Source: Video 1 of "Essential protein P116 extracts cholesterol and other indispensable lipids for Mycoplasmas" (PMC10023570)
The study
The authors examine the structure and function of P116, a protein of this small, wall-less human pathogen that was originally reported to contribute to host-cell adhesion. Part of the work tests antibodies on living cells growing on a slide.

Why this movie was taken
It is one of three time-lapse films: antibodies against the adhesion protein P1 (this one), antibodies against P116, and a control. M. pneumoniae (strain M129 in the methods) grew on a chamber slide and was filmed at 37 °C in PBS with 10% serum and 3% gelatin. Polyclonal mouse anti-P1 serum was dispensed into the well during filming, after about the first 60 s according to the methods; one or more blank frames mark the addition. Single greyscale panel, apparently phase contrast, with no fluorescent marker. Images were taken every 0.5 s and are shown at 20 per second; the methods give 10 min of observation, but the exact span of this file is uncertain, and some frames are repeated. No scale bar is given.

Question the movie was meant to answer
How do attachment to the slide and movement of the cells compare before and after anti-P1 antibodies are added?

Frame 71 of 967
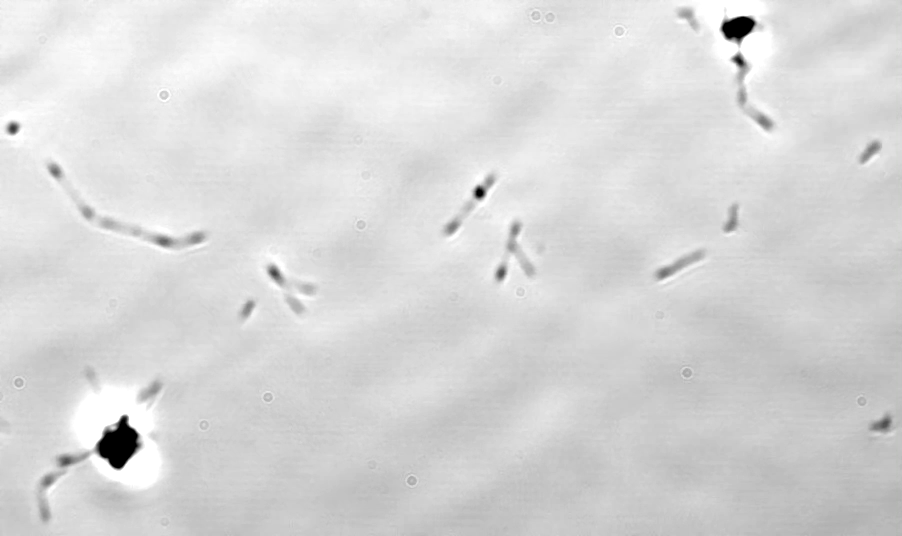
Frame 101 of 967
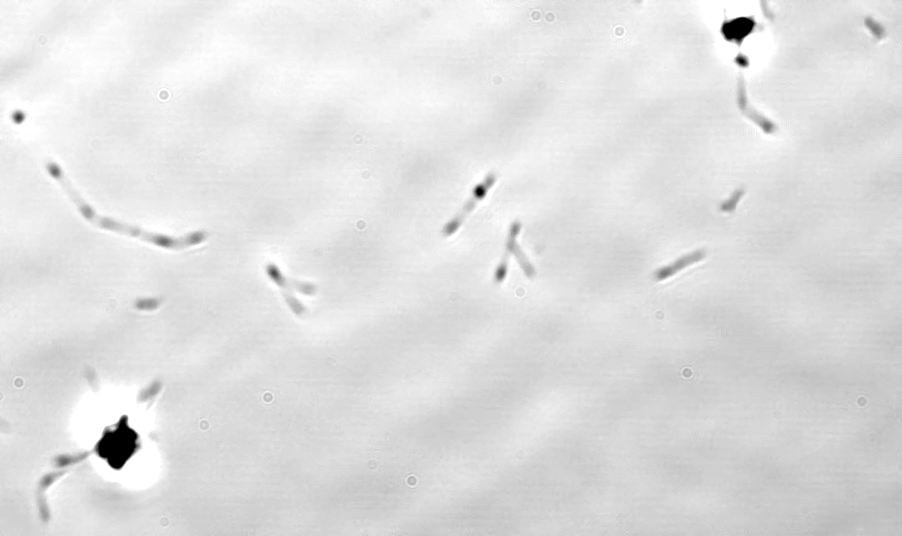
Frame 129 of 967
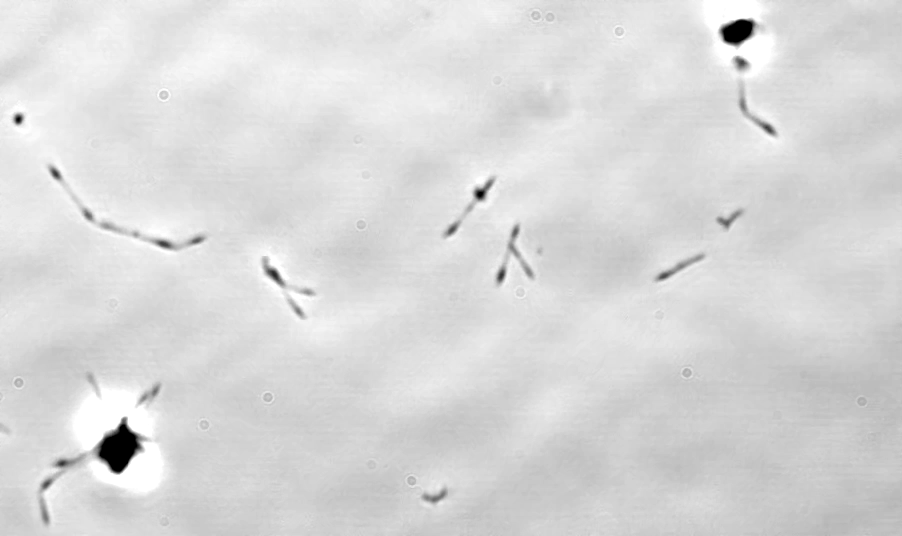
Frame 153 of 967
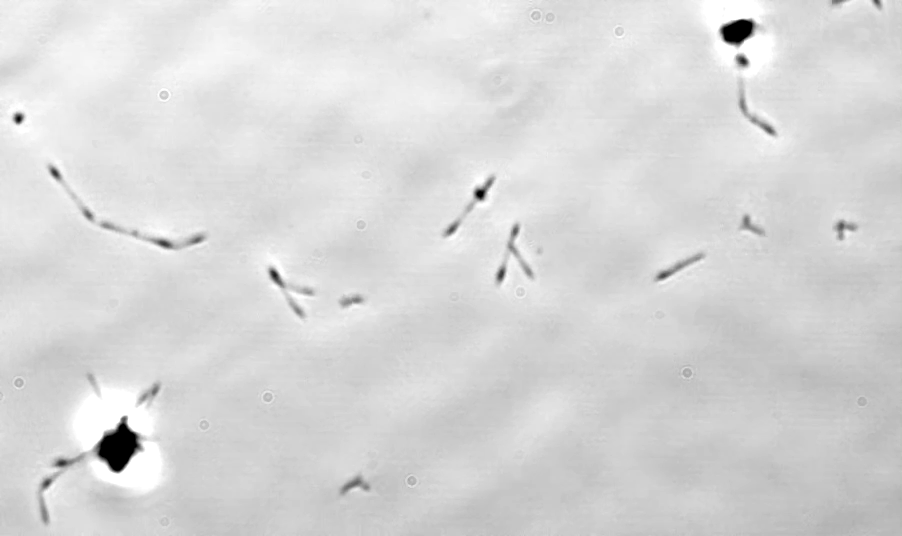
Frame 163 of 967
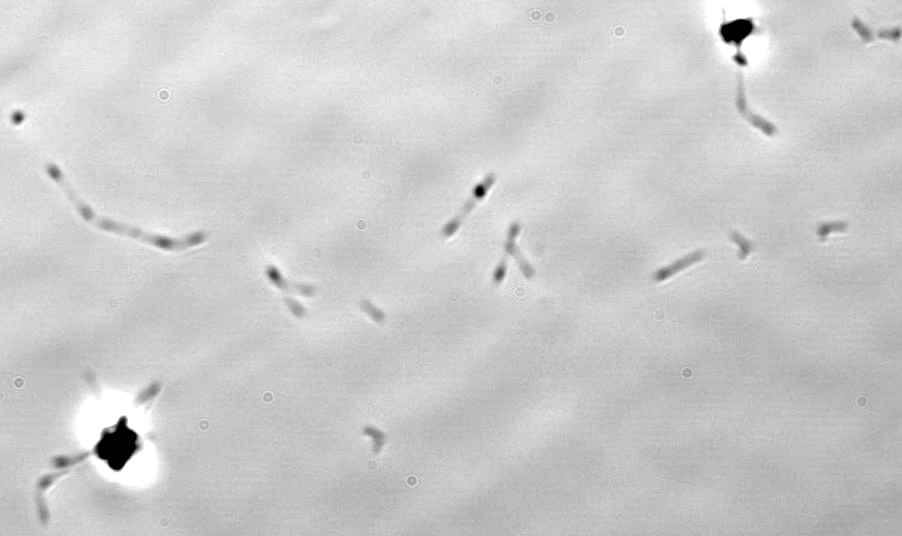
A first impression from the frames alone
Each gliding cell seems to keep its own turning handedness for minutes, through contacts and after serum. Linking positions across the sheets, the short rod leaves the fork, loops clockwise back to it (58-129), loops again (153-250), then goes round through the central rod and fork and back (269-453). The bent cell below also turns mainly clockwise (113-278, then 333-443). The rod shed by the chain turns the other way: it goes up, left, then down past the leftmost rod, and probably right and up to the fork (333-553). Circling also explains why the same cells keep returning to the same anchored groups. The inference is that a fixed structural asymmetry, such as a bent or off-axis attachment organelle or chiral stepping, sets the sense, and that partial P1 blocking does not reverse it before grip fails. Identities across gaps of about 14 s, and especially at the two-cell meeting near frame 471, are inferred.

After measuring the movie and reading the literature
Gliding Mycoplasma cells often keep turning one way
Many gliding Mycoplasma pneumoniae cells keep curving the same way for about a minute in two of three films, but this is a tendency and not a fixed property of each cell, and the control film does not show it beyond a general leaning to counter-clockwise turns.

Mycoplasma pneumoniae glides with its attachment organelle in front. The first reader, working from stills, proposed that each cell keeps its own turning sense for minutes, through contacts and after serum. I tracked the moving cells here, in the control and in the anti-P116 film.

The strong claim fails. Of tracks lasting at least 60 s, the turning sign is constant in 5 of 9 here, 15 of 36 in anti-P116 and 2 of 13 in the control; shuffled windows give 0.6, 4.1 and 1.7. So many cells persist in two films, but the control shows nothing beyond its population leaning. The main-film tracks may include one circler more than once.

The described paths are nevertheless real. The short rod loops clockwise (+404 degrees, then a second loop), the bent cell turns clockwise through more than four circles with two brief reversals, and the shed rod curves counter-clockwise in 9 of 10 windows. The doubtful meeting near 471 is a clean crossing. A tight counter-clockwise circler was missed. Over 15 s turning is correlated in all three films (0.54-0.72); at 60 s only anti-P116 remains clear.

Serum does not visibly reverse turning, but only one clean cell in this film was followed across addition; the sign is kept in 3 of 4 control and 6 of 8 anti-P116 tracks.

Early in the other films cells lean counter-clockwise on screen: 20 of 25 simultaneously visible cells at frame 31 of anti-P116, and 12 of 15 linked tracks before addition in the control. The leaning is gone after frame 600 (22 of 38 and 10 of 21) and never seen here (9 of 18). Camera mirroring is unknown, so the absolute hand is not established.

The cause is untested. A fixed bend of the tip or body should predict turning sense; across cells it did not, with two measures. Cells are only about 20 pixels long, so this null is weak, and no organelle was labelled. A slowly varying intrinsic bias is my best account; correlated random turning, and pivoting by Y-shaped or dividing cells, remain serious rivals.

The paper counts motile and detached cells and, in the passages and figure I read, gives no paths or handedness. The nearest opened paper is a review noting a bend in the organelle that implies a left-right axis. The nearest lead, Burgos 2008 on organelle curvature and gliding in M. genitalium, I know only by title. Older closed papers may hold the same observation, so I rate this a new case of a known kind.

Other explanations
1. Correlated random turning, without lasting cell identity (0.3). For: the control shows 2 of 13 constant tracks against 1.7 expected; correlation is weak by 45-60 s there. Against: 15 of 36 against 4.1 in anti-P116. A long plateau and a slow decay cannot be told apart with these track lengths.
2. Shape or division state: bent, Y-shaped or two-tipped cells pivot (0.35 as a contributor). For: the tightest circler is Y-shaped; blob area correlates with turning rate in the control (rho 0.43, p 0.004) but not in anti-P116 (0.11, p 0.23). Selective loss of other cells could also explain why the CCW leaning fades late. Against: wide loops are common; 21 of 28 control and 39 of 66 anti-P116 tracks with radius above 40 px are CCW.
3. Contact with anchored groups steers cells (0.15). For: the bent cell's two reversals lie near the central rod and fork. Against: most loops are in open space.
4. Flow, drift or identity swaps (below 0.05). Against: opposite senses in one field, CCW at least half in all four quadrants of both other films, the 471 crossing resolved. Mirroring could reverse the absolute label.
5. Repeated counting of long-lived circlers makes the CCW leaning (0.2). For: it fades after frame 600. Against: 20 of 25 simultaneous cells at frame 31 of anti-P116 cannot be repeats; the control snapshots alone are too small.

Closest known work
Nearest paper opened: PMC4923136 (passages read), a review of M. pneumoniae gliding. Same: it says the organelle's paired plates bend about 30 degrees, implying a left-right axis whose alignment during gliding is unknown. Differs: no turning sense is given in the matched passages. Left as new: the per-track turning measurements and the early CCW leaning.
Nearest lead, not open: Burgos et al. 2008 (Mol Microbiol 69:1029), known only by its title in reference lists: deleting M. genitalium MG_217 modifies gliding behaviour by altering terminal organelle curvature. Same link of organelle shape to path, different species; whether it scores handedness could not be checked.
PMC11940719 (passages read): P65 is the M. pneumoniae relative of MG_217; biochemistry, no trajectories.
PMC8498583 (passages read): M. pneumoniae 20 s trajectories, speeds and forces; no handedness in matched passages.
PMC11984735 (word search, no match): antibody stops gliding and detaches cells.
PMC4833410 (passages read) and PMC2759538 (passages read): M. genitalium; no handedness found.
PMC6068192 and PMC12956854 (abstract openings only): rotating M. mobile ghosts; right-turning cyanobacteria.

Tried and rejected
Fixed handedness of every cell: rejected (5 of 9, 15 of 36, 2 of 13 tracks constant). Persistence beyond bias in the control: not found. Bend as predictor of turning sense: not found with two measures, one weakly opposite in the control. First-half bend against second-half turning: null in main and control, rho 0.22, p 0.04 in anti-P116, not corrected for several tests. Bend leading turning in time within cells: none. Population leaning in the main movie: none (9 of 18). Leaning through the whole film: rejected, gone after frame 600. Serum or flow as the cause: rejected. Identity swap at 471: rejected. Separations above 75 s: too few tracks. The first anti-P116 tracking run failed and was redone with lighter settings.

